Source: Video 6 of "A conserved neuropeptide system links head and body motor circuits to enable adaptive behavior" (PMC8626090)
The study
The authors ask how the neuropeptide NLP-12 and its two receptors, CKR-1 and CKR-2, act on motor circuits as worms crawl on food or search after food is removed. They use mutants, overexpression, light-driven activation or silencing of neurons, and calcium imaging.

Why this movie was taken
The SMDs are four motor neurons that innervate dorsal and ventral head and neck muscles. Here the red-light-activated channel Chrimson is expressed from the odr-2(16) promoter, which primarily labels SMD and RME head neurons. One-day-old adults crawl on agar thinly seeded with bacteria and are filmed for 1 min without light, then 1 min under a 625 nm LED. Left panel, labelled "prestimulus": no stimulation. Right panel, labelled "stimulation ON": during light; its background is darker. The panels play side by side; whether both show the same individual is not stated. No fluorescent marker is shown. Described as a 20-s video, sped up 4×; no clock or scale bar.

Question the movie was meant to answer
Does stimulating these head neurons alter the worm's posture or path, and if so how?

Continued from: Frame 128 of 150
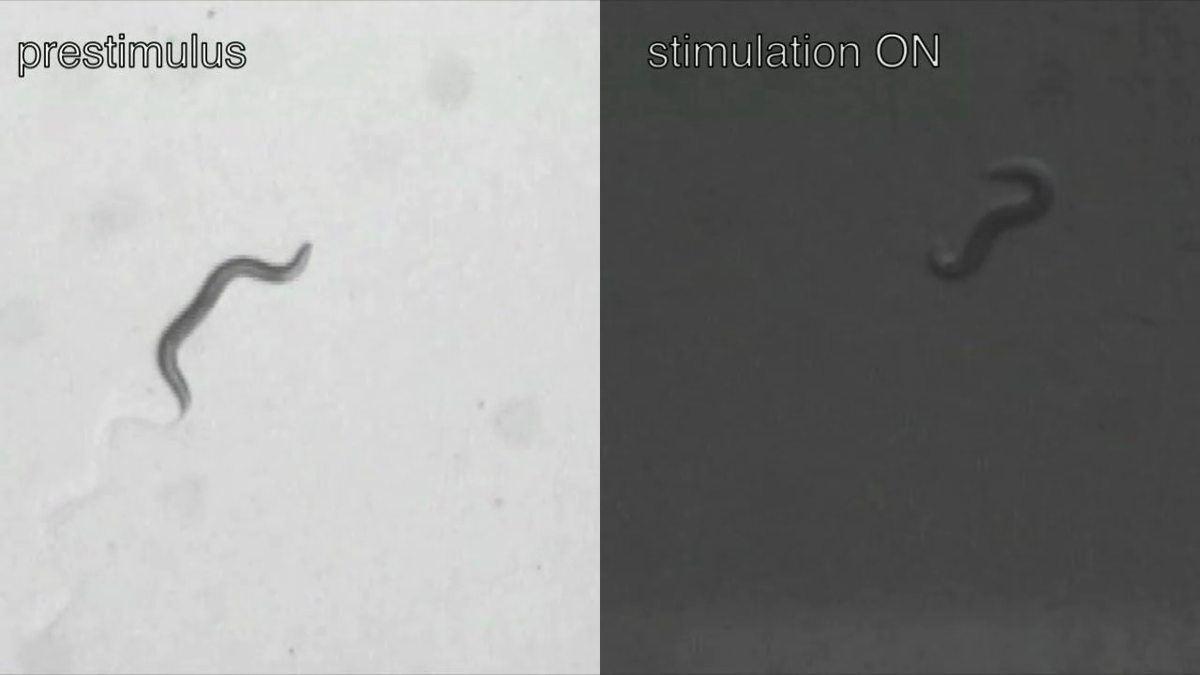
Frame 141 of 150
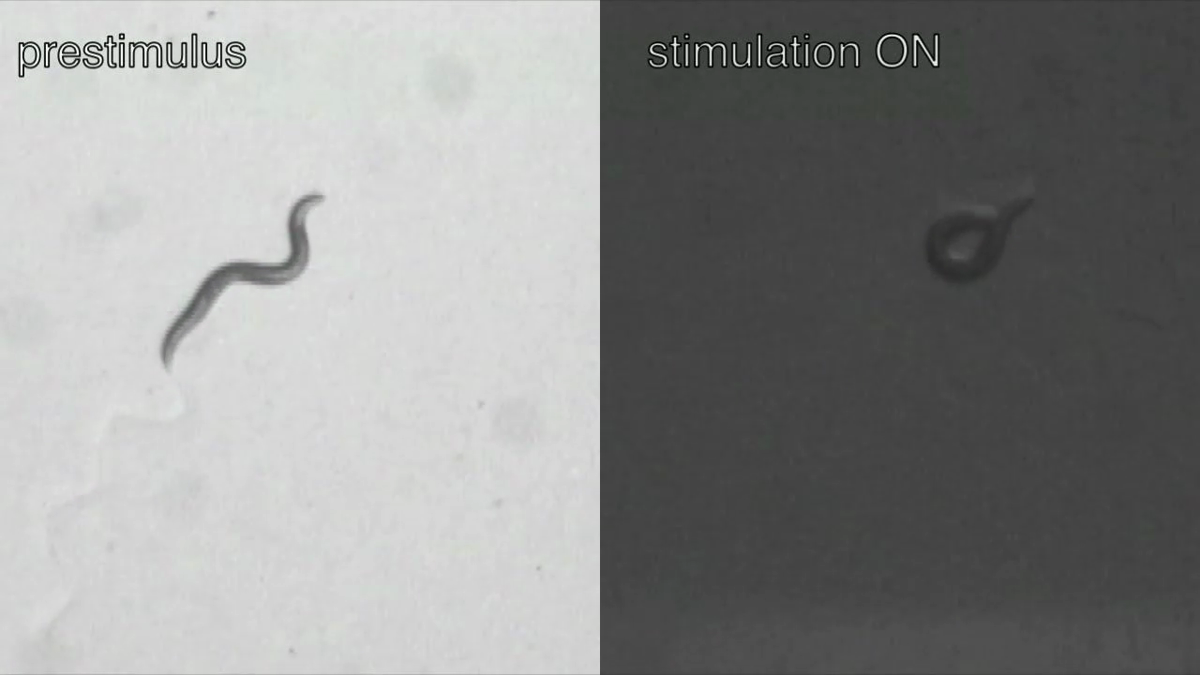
The stimulated worm drives its coil-side bend into a closed ring. Over about 7 s the head keeps curling the same way: the nose sweeps round until the loop closes against the midbody, then the ring rounds out. Meanwhile the tail is drawn through the old hairpin and left as a short, nearly straight stub, so forward crawling continues. This recreates the earlier coil, but from forward crawling and with no reversal just before it, so a lone omega turn following a reversal is an unlikely explanation for both. In other work, stimulating all four SMDs together made worms circle ventrally (PMC6010301), so repeated one-sided coiling could come from driving dorsal and ventral SMDs at once, though here the side cannot be identified and RMEs are driven too. Chrimson-driven SMDs probably prolong neck contraction, which is relayed tailward as the body follows.

Without light, the worm deepens its head bend to about a right angle, straightens the head, then tips the nose the other way. Its tail advances about a fifth of a body length, leaving its last bend in the groove. Its head switches sides within the time the lit worm takes to close one loop.

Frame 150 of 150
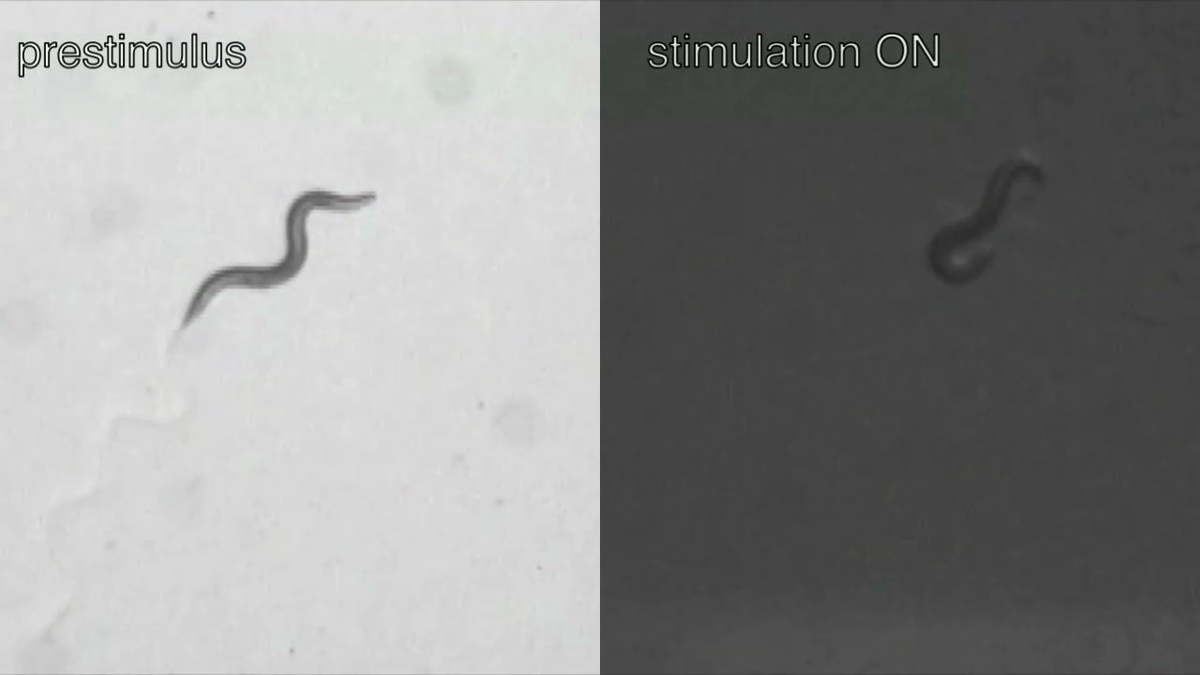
The stimulated worm breaks out of its second coil by forward crawling. The tail stub is drawn in over the first second or so; then the head crosses the tail and lengthens past the ring, which opens into a hook as the tail follows round it. The emerging part is continuous with the far side of the ring and the tail is left as a free tip inside the hook, so this is the head coming out, not the stub re-extending. After only a shallow counterbend, its tip hooks again toward the coil side, repeating the first release. This recurring lopsided rhythm fits Chrimson-driven SMDs deepening bends without locking the neck, with feedback or rhythmic input probably ending each one.

The unlit worm carries its head bend to about a right angle, extends it, then lifts the nose into a counterbend, advancing about a sixth of a body length along an open path.

Across the movie, light accompanies deeper bends, a long reversal and a more local path; RME co-activation and the absence of a light-only control leave SMD causation unproven here.

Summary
In a worm crawling forward, head muscles start each dorsal-ventral bend, and other work suggests curvature-sensing motor neurons relay it tailward, so head bending sets both wave depth and heading. In backward crawling, bends run from tail to head and depend on A-type motor neurons (PMC5780044). Times below assume 4× speed, about 0.53 s per frame; this gives 80 s rather than the stated 60 s, so they are approximate.

Without light, the worm kept alternating head bends along an open wave, advancing over one body length by frame 105 (about 55 s). Under light, the worm was already sharply bent at frame 1. It then probably crawled backward, tail first, for about 22 s and one body length, making tail-end hairpins at about 6 and 22 s while its trailing head swung off the track. After a pause of about 4 s it moved forward from about 27 s, coiled head first, and pushed its head out across its tail at about 40 s. Forward crawling continued to the end, with hairpins at about 48-55 and 62 s and a second coil from about 72 s, which had opened by 79 s. Deep counterbends came between some of these. Chrimson drive probably deepened and prolonged head bends without stopping the rhythm.

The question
Partly answered. Light accompanied deeper bends: the largest single bend was typically about 190-200° outside the coils (frames 13, 42, 117), against about 100° without light, and the worm also closed into full coils (frames 65, 141). Its path repeatedly changed heading and its centre stayed within about half a body length, while the unlit worm moved onward (frames 1, 55, 105, 150). The reversal contributes to this local path early on; later, sharp turning explains it, because the worm slid along its own curve at least as fast as the unlit one. Alternation and forward crawling persisted (frames 104, 128). The first coil followed a reversal and could be an ordinary omega turn (PMC3614513), but the later hairpins and second coil arose during forward crawling, which argues against one spontaneous turn. However, this is one example per condition, light onset is not shown, and there is no light-only control. SMD and RME were driven together, so the movie cannot assign the effect to SMDs. Head identity comes from which end leaves its track and from the later movement, not from visible anatomy.

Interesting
1. Both coils and the tightest head-led hairpins of the forward phase fell on one side (frames 65, 95, 117, 141), whereas the tail-end hairpins during backing fell on the other (frames 13, 42). Stimulating all four SMDs together made worms circle ventrally in other work (PMC6010301), so the coil side may be ventral; unequal Chrimson expression or an existing turning bias is also possible. I am fairly confident of the pattern in this worm. Score dorsal or ventral side across many worms using the vulva, and stimulate SMDD or SMDV separately.

2. The head tip switched sides before the neck under steady light (frames 105-112). A rhythm source, possibly RMD or body-bend feedback, may override constant drive. I am moderately confident of the order and unsure of the source. Image RMD and SMD calcium during stimulation, or silence RMD.

3. Bends were about as deep while the worm backed up as while it crawled forward (frames 13, 42, 104), although a backing wave starts at the tail, away from the head muscles SMDs excite. SMD processes run along the body from head to tail (PMC6010301), so they might influence it directly; indirect recruitment of the backing circuit is another possibility, and a spontaneous reversal is not excluded. I am fairly confident of the backward travel and unsure of its cause. Compare reversal rate and length with and without Chrimson under the same light, illuminate only the head, and image AVA.

